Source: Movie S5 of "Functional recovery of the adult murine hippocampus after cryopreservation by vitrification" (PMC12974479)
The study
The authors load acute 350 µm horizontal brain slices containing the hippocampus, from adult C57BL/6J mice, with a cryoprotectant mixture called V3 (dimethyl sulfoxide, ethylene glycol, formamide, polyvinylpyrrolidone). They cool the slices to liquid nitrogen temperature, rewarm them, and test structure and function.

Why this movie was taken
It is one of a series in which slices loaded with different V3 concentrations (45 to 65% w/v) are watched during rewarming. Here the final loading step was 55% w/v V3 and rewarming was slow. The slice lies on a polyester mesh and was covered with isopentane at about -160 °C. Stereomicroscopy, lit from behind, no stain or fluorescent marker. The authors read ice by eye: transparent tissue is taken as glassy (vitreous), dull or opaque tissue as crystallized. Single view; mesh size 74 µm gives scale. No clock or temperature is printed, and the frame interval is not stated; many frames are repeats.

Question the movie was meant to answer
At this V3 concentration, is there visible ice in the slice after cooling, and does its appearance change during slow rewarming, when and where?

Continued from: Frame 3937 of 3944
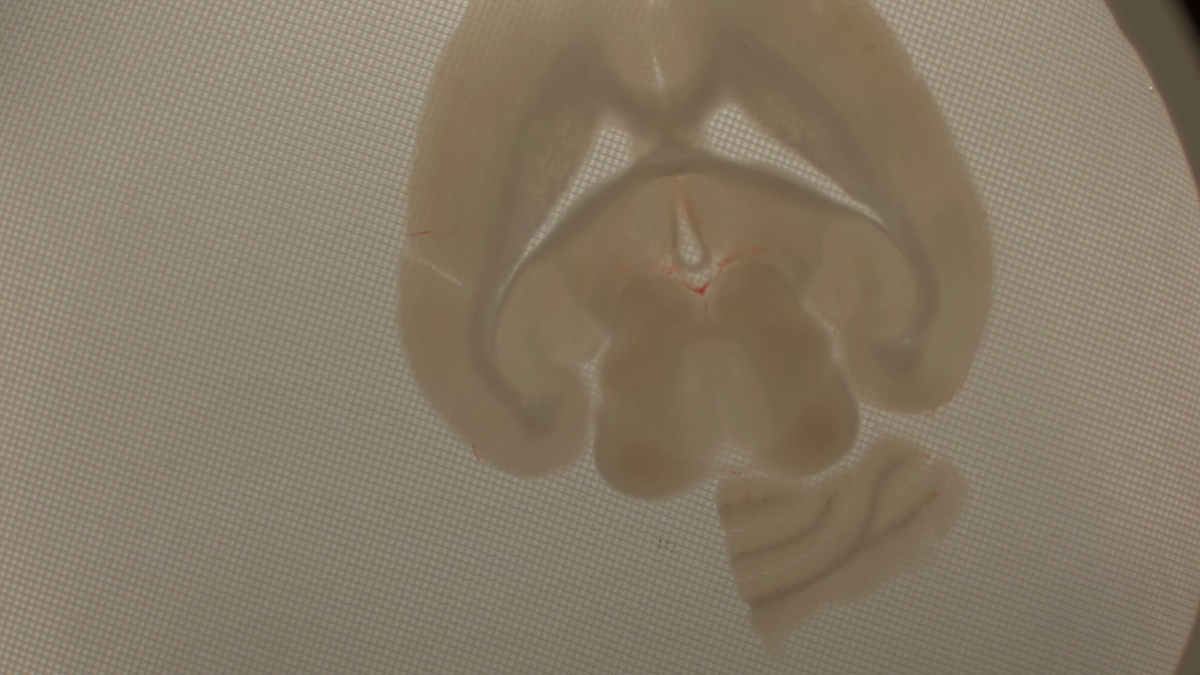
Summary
V3 replaces part of the water in cells and extracellular space and hinders ice nucleation, so a cold slice can solidify as glass. On slow rewarming, water regains mobility and nuclei can grow into light-scattering ice (devitrification) before melting. No clock or temperature is shown, so times are frame numbers.

The slice was mostly translucent at first, including after liquid was added at about frames 71 to 106, but rounded dark spots, probably ice formed during cooling, lay in the ventricles, thalamus, hippocampi and one lateral cortex. From about frame 470 that cortex dulled, and the dulling swept across to the opposite hemisphere and cerebellar piece, covering nearly the whole slice by 865. Tissue was darkest at about 1360 to 1600. It then paled continuously, regaining about a third of the lost light by 2250, 60% by 2750 and nearly all by 3200, and stayed clear to 3937. The likeliest sequence is partial crystallization on cooling, devitrification, then melting. Gross outlines were preserved, but membranes and synapses cannot be judged.

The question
The movie largely answers it. After cooling, no broad ice zone is visible, but the spots are probably visible ice: they keep their arrangement through the liquid addition and until dulling reaches them, and are absent after clearing. The authors' captions report partial crystallization during cooling at 53, 54 and 56%, and the 53% slice shows similar spots beside broadly dull tissue. During slow rewarming dulling begins at about frame 470, is nearly slice-wide by 865, and reverses from about 1600 to a plateau at about 3200. By the authors' criterion, the remaining glassy tissue crystallized while warming. Bare mesh stayed bright as tissue darkened and did not brighten overall as it cleared, so lighting is not the cause. Surface frost and film contributed. In the companion movies the 56% slice also dulls throughout, the 59% slice turns granular only in part, and the 65% slice stays clear, so 55% lies below the concentration that protects during slow warming. One slice per concentration cannot fix that threshold.

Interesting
1. Myelinated tracts reverse contrast: darker than grey matter at frame 1, paler by 610 on the early side and by 862 along the fimbria-fornix arch, darker again by about 3050. On the late side the lateral tract became only slightly paler than grey matter. Lipid-rich white matter may form less or finer ice, or load differently. The reversal is clear; the cause is uncertain. Cryo-Raman or X-ray diffraction by region could test it.

2. Regions that dulled first were generally also first to clear (rank correlation 0.57 across the tissue). Uneven warming predicts this. Poorer V3 loading predicts the opposite, because dilute solution should freeze sooner but melt at a higher temperature. A warming gradient is therefore the better explanation of where dulling starts, with moderate confidence; local thermometry and rotated slices would test it.

3. The cooling-phase spots did not measurably enlarge before dulling reached them, and dulling also covered tissue without obvious spots. New ice therefore probably grew from nuclei too small to see rather than only from these crystals. Confidence is low; cryomicroscopy at higher magnification would help.

